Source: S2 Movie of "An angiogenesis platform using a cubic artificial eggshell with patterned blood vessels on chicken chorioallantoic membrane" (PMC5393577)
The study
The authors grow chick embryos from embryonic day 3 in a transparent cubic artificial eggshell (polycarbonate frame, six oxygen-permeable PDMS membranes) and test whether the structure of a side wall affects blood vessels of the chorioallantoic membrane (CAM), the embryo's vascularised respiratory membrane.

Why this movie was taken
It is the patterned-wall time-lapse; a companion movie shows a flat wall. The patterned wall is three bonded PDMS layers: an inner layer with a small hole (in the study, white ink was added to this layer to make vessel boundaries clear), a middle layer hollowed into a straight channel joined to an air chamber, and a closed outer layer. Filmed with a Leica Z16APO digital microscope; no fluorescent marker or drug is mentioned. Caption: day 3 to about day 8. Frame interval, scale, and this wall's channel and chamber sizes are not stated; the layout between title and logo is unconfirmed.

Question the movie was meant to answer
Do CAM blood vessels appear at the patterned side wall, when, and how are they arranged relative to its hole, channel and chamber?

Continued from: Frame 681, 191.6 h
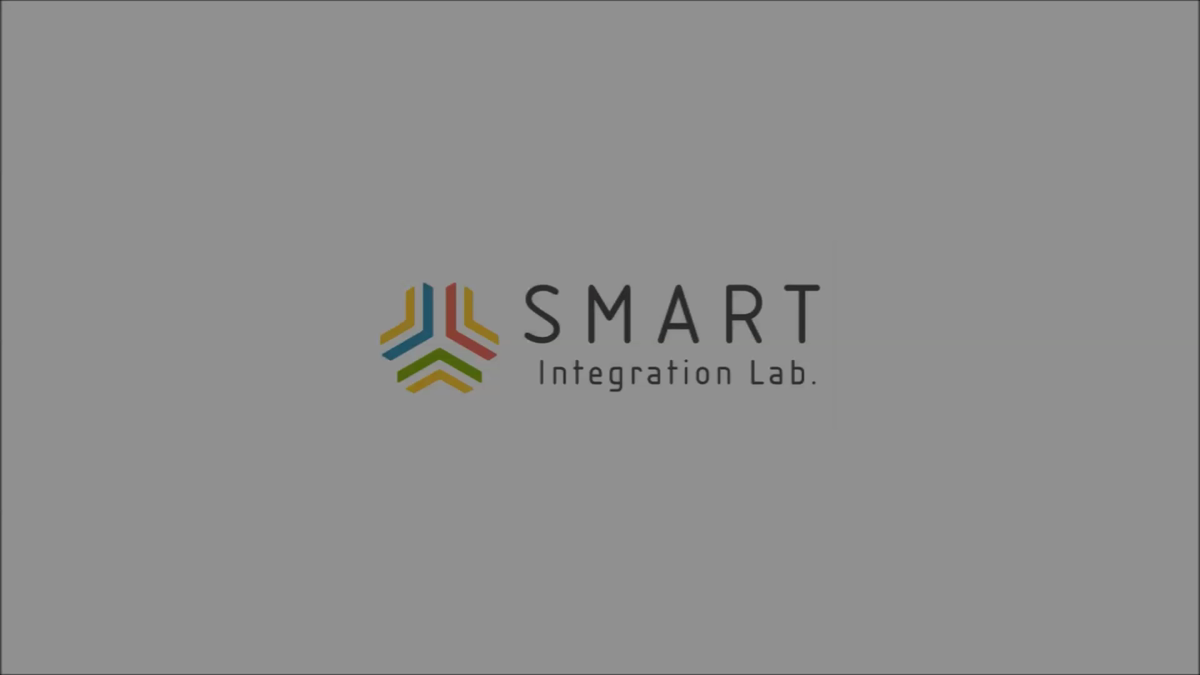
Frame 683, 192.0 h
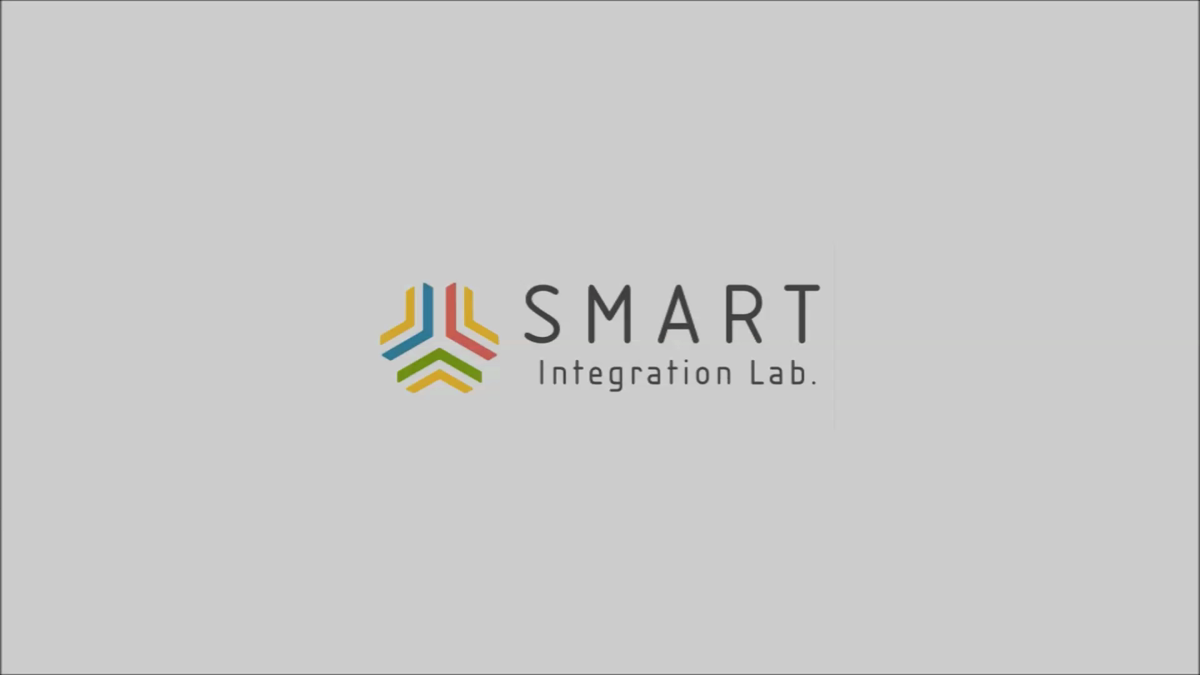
The embryo and its membranes are still out of view: only the lab logo brightens further, so this interval shows no vessel growth, regression or response to the patterned wall. It also cannot tell us whether the embryo was still alive when filming ended.

One limit on the oxygen explanation is worth adding. Oxygen around the hole and channel was never measured here, and the pattern itself changed as fluid and vascular membrane replaced air in the channel and the chamber's near corner. Any oxygen difference set by the wall would therefore probably have shifted while vessels were arriving, so their final layout cannot be matched to one fixed gradient. Measuring local oxygen and pressure across the hole, and following endothelial tips within the channel, would help separate oxygen-guided growth from mechanical bulging.

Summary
The chick embryo depends on extraembryonic circulations that spread over the egg contents and exchange gas through the wall. In normal eggs, yolk sac vessels lead at day 3, and the CAM takes over respiration later.

Labelled hours include title cards. If tissue footage (98.4–190.6 h) runs evenly from day 3 to 8, 114 h is about day 3.9 and 130 h about day 4.7.

At 98.4 h the wall shows yolk below clear fluid, without resolved vessels. The yolk surface then slides, with one abrupt shift near 106 h, and sags and folds. By about 114 h short vessels stand at the top rim, and by 121.3 h several hang behind a curved, descending membrane edge. By 144.5 h blood-filled vessels cross the chamber's upper edge and the membrane catches on the hole. From about 148 h a tongue of vascular membrane enters the hole, crosses about two thirds of the channel between 150 and 156 h, and occupies the chamber's near corner by 174.8 h. Vessels beside the hole fan in toward it. Afterwards the upper membrane mostly sags, while the tongue advances slowly. The first vessels are probably yolk sac; the CAM's share later is unresolved.

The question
The movie largely answers it. Vessels appear at the patterned wall by about 114 h (near day 4), descending from above. Over the chamber they stay roughly parallel; most end in its upper part, and one thin vessel reaches about halfway down. At the hole they converge, and membrane carrying vessels enters and aligns them along the channel, reaching the chamber's near corner. The tongue hides the vessels behind it, so it lies within the wall. The flat-wall companion shows a similar start from above, but its vessels spread downward to near the wall's bottom, with no convergence or tongue. A companion recording of other straight channels (500 and 70 µm) shows blood moving in vessels inside them. There is one embryo per wall, so the difference in reach could be individual. Oxygen guidance is not shown.

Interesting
1. The tongue moves in quickly, then slows, behind a layer of clear fluid; vessels on it move inward, and the membrane edge beside the hole is drawn slightly up (about 148–160 h). Herniation by suction or pressure probably aligns vessels by confinement, rather than oxygen-guided sprouting. Entry and alignment are clear; the driving force is a guess. Varying pressure with the chamber vented or sealed, while tracking endothelial tips, would test it.

2. Pale forked trees widen between blood-filled vessels and shift differently from them (159.6–174.8 h). Similar pale streaks develop at the flat wall, so the pattern is not needed. They could be yolk sac folds lined by yolk-filled endoderm, or poorly perfused vessels and their sheaths. The trees are clear; their identity is uncertain. Intravascular dye plus endothelial and endodermal staining would distinguish these.

3. The first vessels on these walls may be yolk sac rather than CAM. They arrive near day 4, before the allantois and chorion normally begin to fuse at about day 5 (PMC4821564). At the flat wall they end in a thin marginal vessel like the sinus terminalis that bounds the yolk sac's area vasculosa (PMC11785533); here only a short stretch of such a margin is seen. This is moderately likely. Dye injected separately into vitelline and allantoic vessels would show which circulation fills the wall and the channel.

